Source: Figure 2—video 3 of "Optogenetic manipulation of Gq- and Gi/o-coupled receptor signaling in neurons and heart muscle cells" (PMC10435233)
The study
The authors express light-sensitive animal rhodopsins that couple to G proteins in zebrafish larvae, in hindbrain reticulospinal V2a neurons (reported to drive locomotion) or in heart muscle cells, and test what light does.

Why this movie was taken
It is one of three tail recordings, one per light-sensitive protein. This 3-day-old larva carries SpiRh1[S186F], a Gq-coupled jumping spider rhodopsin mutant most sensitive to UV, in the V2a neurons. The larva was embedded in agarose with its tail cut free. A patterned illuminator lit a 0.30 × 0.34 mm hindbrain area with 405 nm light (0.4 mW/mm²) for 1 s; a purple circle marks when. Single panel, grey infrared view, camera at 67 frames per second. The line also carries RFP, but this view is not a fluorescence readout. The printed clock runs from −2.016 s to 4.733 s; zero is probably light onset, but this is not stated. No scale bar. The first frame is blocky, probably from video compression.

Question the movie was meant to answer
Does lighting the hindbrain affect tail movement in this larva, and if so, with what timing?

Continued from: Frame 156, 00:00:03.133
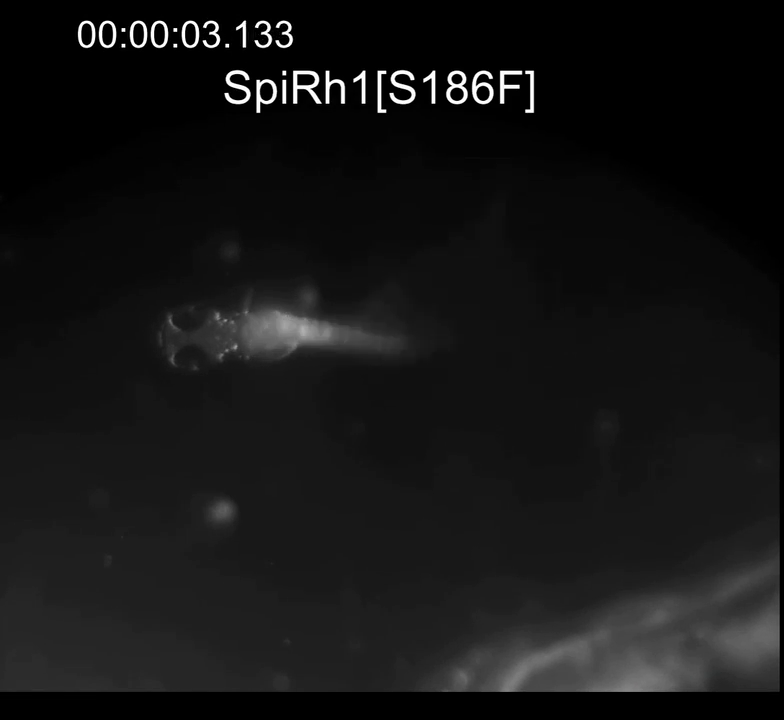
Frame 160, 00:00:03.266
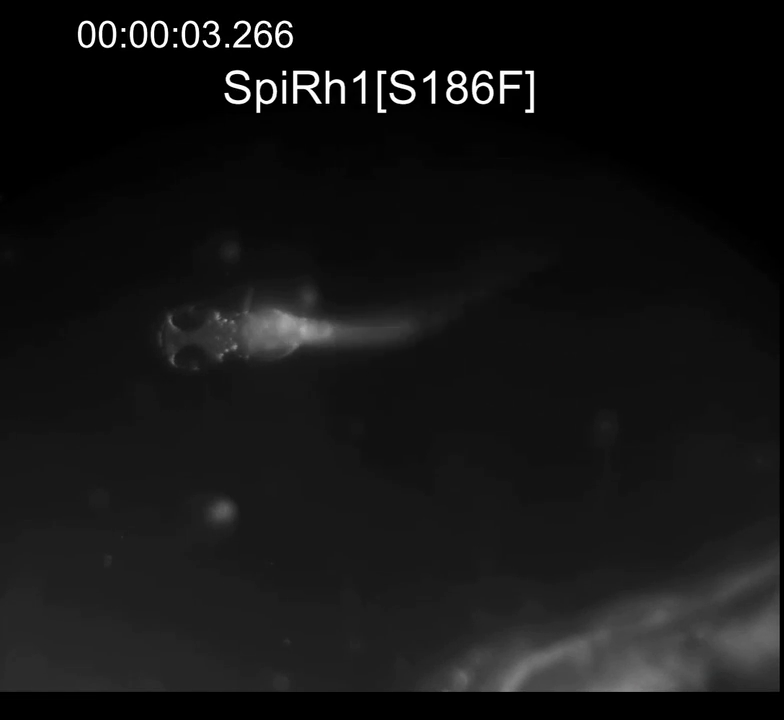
The larva is still swimming, with the bout now about 0.5 s long including its small build-up and continuing about 2.3 s after light-off. The near tail alternates between a more deflected and a straighter position in successive views, while the far tail curves toward the opposite side and the head stays fixed. These opposing curves along one body fit a bend travelling toward the tip, with left and right muscle blocks active at different phases.

The near tail no longer shows the wide side-to-side jumps of 3.066-3.133 s. By 3.266 s it lies almost along the body axis, and the far tail is traceable as one smooth, shallow curve. Muscle drive may be weakening or the beats slowing, but the far tail could simply have been caught near a turning point. Views 33 ms apart cannot follow each beat, so the repeated similar shapes do not mean the tail paused.

Outlasting the light is expected of lingering Gq signalling, but a spontaneous bout could last this long too.

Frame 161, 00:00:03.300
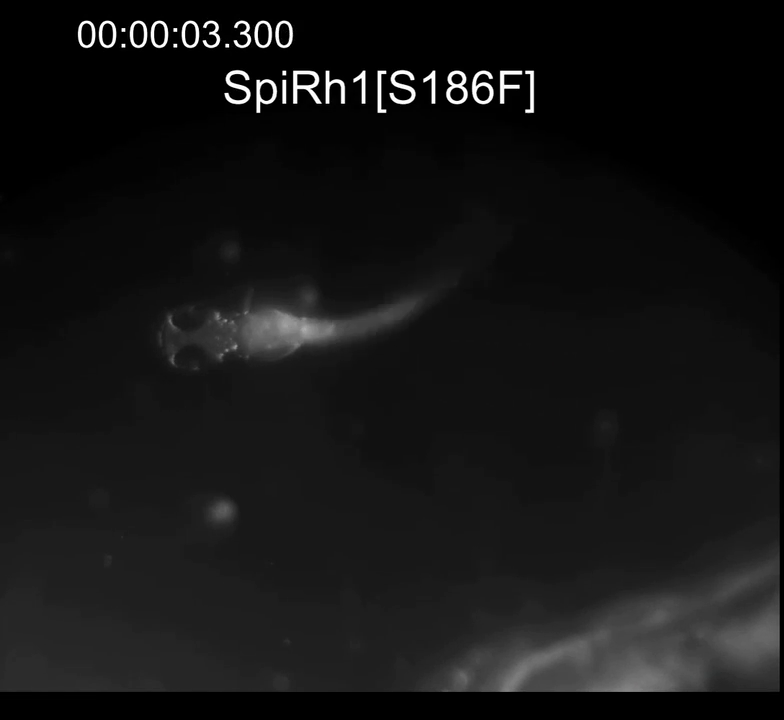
The larva's swimming circuit is still delivering strong output, so my suggestion at 3.266 s that muscle drive was weakening now looks wrong. Within 33 ms, the near tail goes from lying almost along the body axis to a clear bend. The free tail now forms one continuous curve to the side the far tail already occupied, while the head and trunk stay fixed. Muscle blocks along that side have probably just shortened together or in quick succession.

The near tail is fairly sharp, suggesting it is close to a turning point, whereas the far tail is broad and smeared, so it is probably still sweeping. That fits a bend reaching the tip later. The far tail's earlier position does not mean the bend travelled forward, because part or all of a beat could fall between views.

The bout now spans almost 0.6 s including its small build-up, about 0.35 s of it strong beating, without clear decay. This suggests continuing excitation of the spinal circuit. Its source remains unresolved.

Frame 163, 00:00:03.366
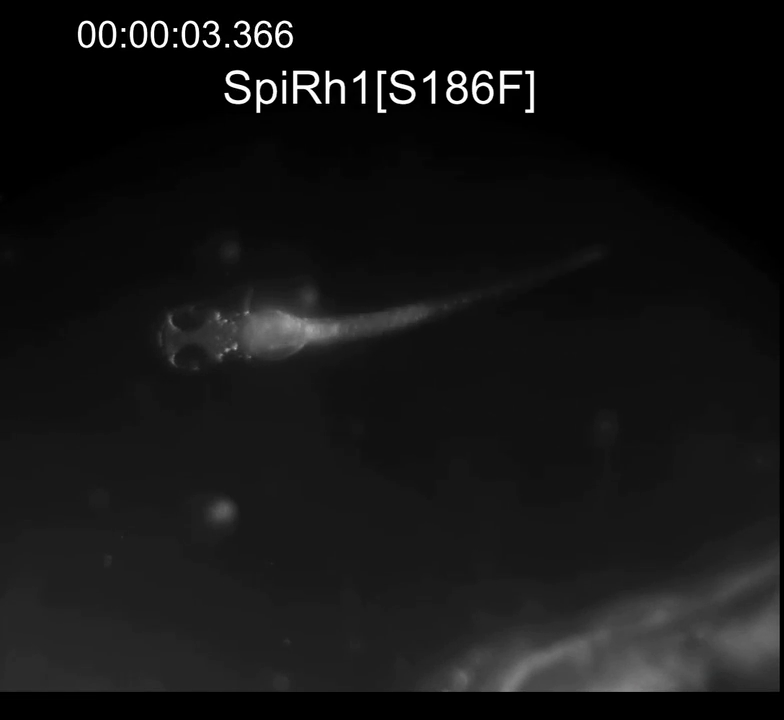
The larva's swimming circuit has probably just stopped driving strong beats, or paused. The large, smeared bend at 3.300 s has given way by 3.333 s to a shallower curve on the same side, with the far tail still somewhat blurred. By 3.366 s the far tail has eased about 2% of body length back toward rest, roughly a quarter of its displacement, and its blur is less. A small one-way change together with fading blur suggests that the tail is slowing, although two views could still sample similar phases of a beat. Axial muscle on the bent side has probably begun to relax, leaving body stiffness and water drag to settle the tail.

If this is the end, strong beating lasted about 0.4 s after its build-up and stopped abruptly following the vigorous bend at 3.300 s. In other zebrafish work, silencing hindbrain V2a neurons stops ongoing swimming, so their excitation may have fallen below threshold here. Gq signalling could still persist, because spinal and hindbrain circuits can end a bout themselves. Renewed beating would show this was only a pause.

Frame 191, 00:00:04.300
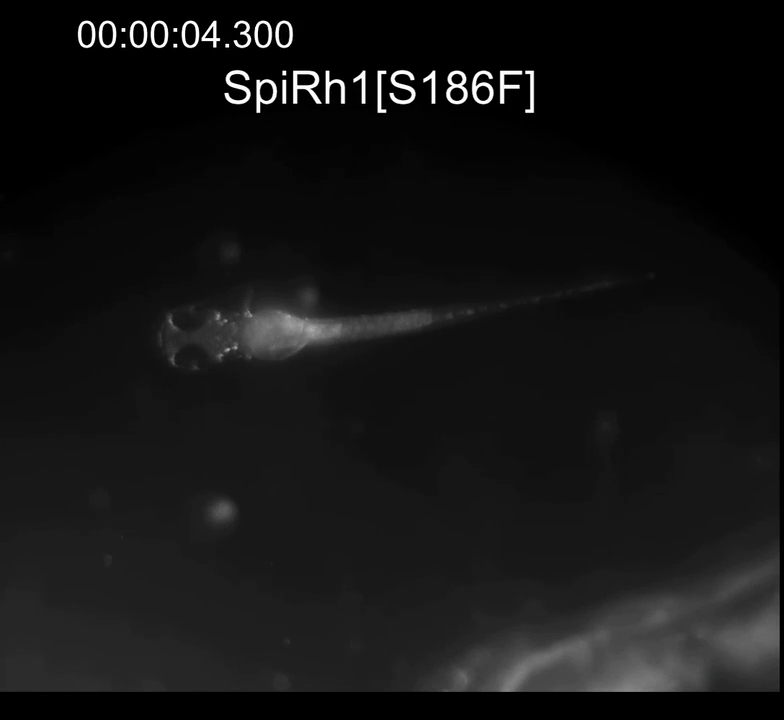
The larva's swimming circuit has stopped, confirming that the shallow curve at 3.333-3.366 s was the end of strong beating and not a brief pause. The tail never crosses back to the other side, and no frame shows a renewed bout or flick. It eases in one direction toward its slanted resting line: the far tail is displaced by about 6-7% of body length at 3.366 s, about 3% near 3.77 s and about 1.6% at 4.300 s, while the head stays fixed.

This return takes several hundred milliseconds, slow for axial muscle that can alternate many times a second. Weak, fading motor-neuron drive to muscle on the bent side probably holds some tension, although passive recoil against water drag could contribute.

The record so far is one bout: small movements from about 2.4-2.6 s after light onset, then about 0.4 s of strong beating from about 2.9 s. Any Gq signalling left in the V2a neurons is now below the swim threshold, or is being held in check by the circuit after the bout. A spontaneous swim would end the same way.

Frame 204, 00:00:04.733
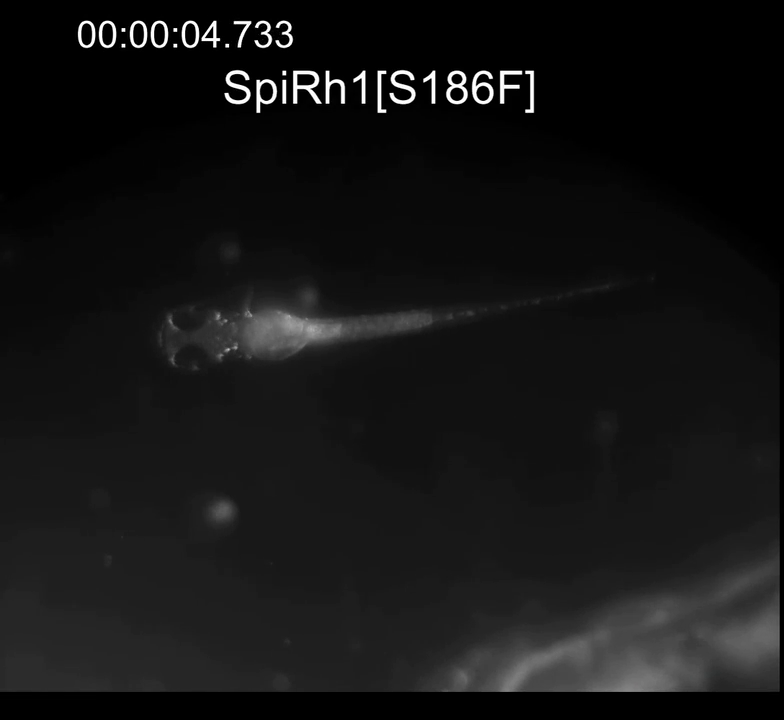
The larva's swimming circuit stays silent through 4.733 s, about 1.4 s after strong beating stopped. The tail keeps its slanted posture with no bend, and no frame shows a renewed bout. The tip drifts by well under 1% of body length toward the resting line, so the last muscle tension or passive recoil has nearly gone.

The light is therefore followed by one bout, with weak movement from about 2.4-2.6 s after onset, about 0.4 s of strong beating from roughly 2.9 s, and no visible swim during the pulse. Slow Gq signalling in V2a neurons could explain this delay. If signalling persists, however, it is not strong enough to keep the larva swimming, perhaps because receptor quenching, calcium clearance or circuit inhibition has lowered excitability. The recording is too short to exclude later bouts. One trial cannot tell a rhodopsin-driven swim from a spontaneous or natively light-evoked one; repeated trials with receptor-free siblings could.

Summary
V2a neurons in the zebrafish hindbrain excite spinal circuits that make left and right axial muscles contract in turn, so the free tail reports their command. SpiRh1[S186F] should excite these neurons indirectly, through Gq and phospholipase C. This larva's tail held its slanted resting line from −2.016 s, through the light pulse (mark present from 0.000 to 1.000 s, gone by 1.033 s) and until 2.400 s. A very small tail shift appeared by 2.500 s and grew from about 2.63 s into small to-and-fro movements. The spinal circuit then drove strong beating from about 2.93 s. The tail changed sides repeatedly at 3.033–3.133 s, and the near and far tail curved in opposite directions while the head stayed fixed. Strong beating ended abruptly by about 3.33 s. The tail then eased back without crossing the midline and was still just short of its original line when the recording ended at 5.000 s. Lingering Gq signalling could have brought V2a neurons slowly to threshold, but no molecule or neuron was imaged.

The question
The movie answers this partly. It shows the timing clearly: the larva made no visible swim during the light, then one bout. Weak movement began about 2.4–2.6 s after onset, and about 0.4 s of strong beating began about 2.9 s after onset, 1.9 s after light-off. Every frame up to 2.400 s shows rest; those from 2.63 to 3.33 s show the build-up and bout; later ones show slow settling. In the study's companion tail movies of other larvae, one carrying a channelrhodopsin moved within about 0.1 s of light onset, and one carrying unmutated SpiRh1 started at about 1.8 s, also after its 1 s pulse. The late start therefore resembles that of the other Gq-coupled receptor, though each is one trial. This movie cannot show that light caused the bout. A spontaneous swim or a native response to violet light, through the eyes or hindbrain photoreceptors, remains possible. In related tests with blue or green pulses, 3-day siblings lacking the light-sensitive protein moved in about 2–25% of trials (PMC10435232). Repeated trials and violet-lit siblings lacking the rhodopsin are needed.

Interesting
First, the start was graded. The light spot at a pectoral fin base began to change at about 2.4 s, the tail shifted by 2.5 s, and small tail movements grew over the next 0.4 s into strong beating. Weak motor drive probably preceded full recruitment. I am confident of the growth from about 2.63 s, less so that the first tiny shift was motor output and not a postural adjustment. Motor nerve recordings or faster close-up imaging over many trials would test it.

Second, the bout ended abruptly, but the tail took over a second to settle from one side and finished about 1% of body length off its starting line. I am confident of the slow return, less so of its cause: residual one-sided muscle tone or passive recoil. Muscle recordings, and released bends in paralysed larvae, would separate these.

Third, only one short bout followed the pulse. If Gq signalling persisted, the circuit may impose its own bout ending. My confidence is low from one trial. Longer recordings with V2a calcium imaging could test this. So could green light after the pulse, because about 550 nm light returns purified SpiRh1[S186F] to its dark state (PMC6513861).

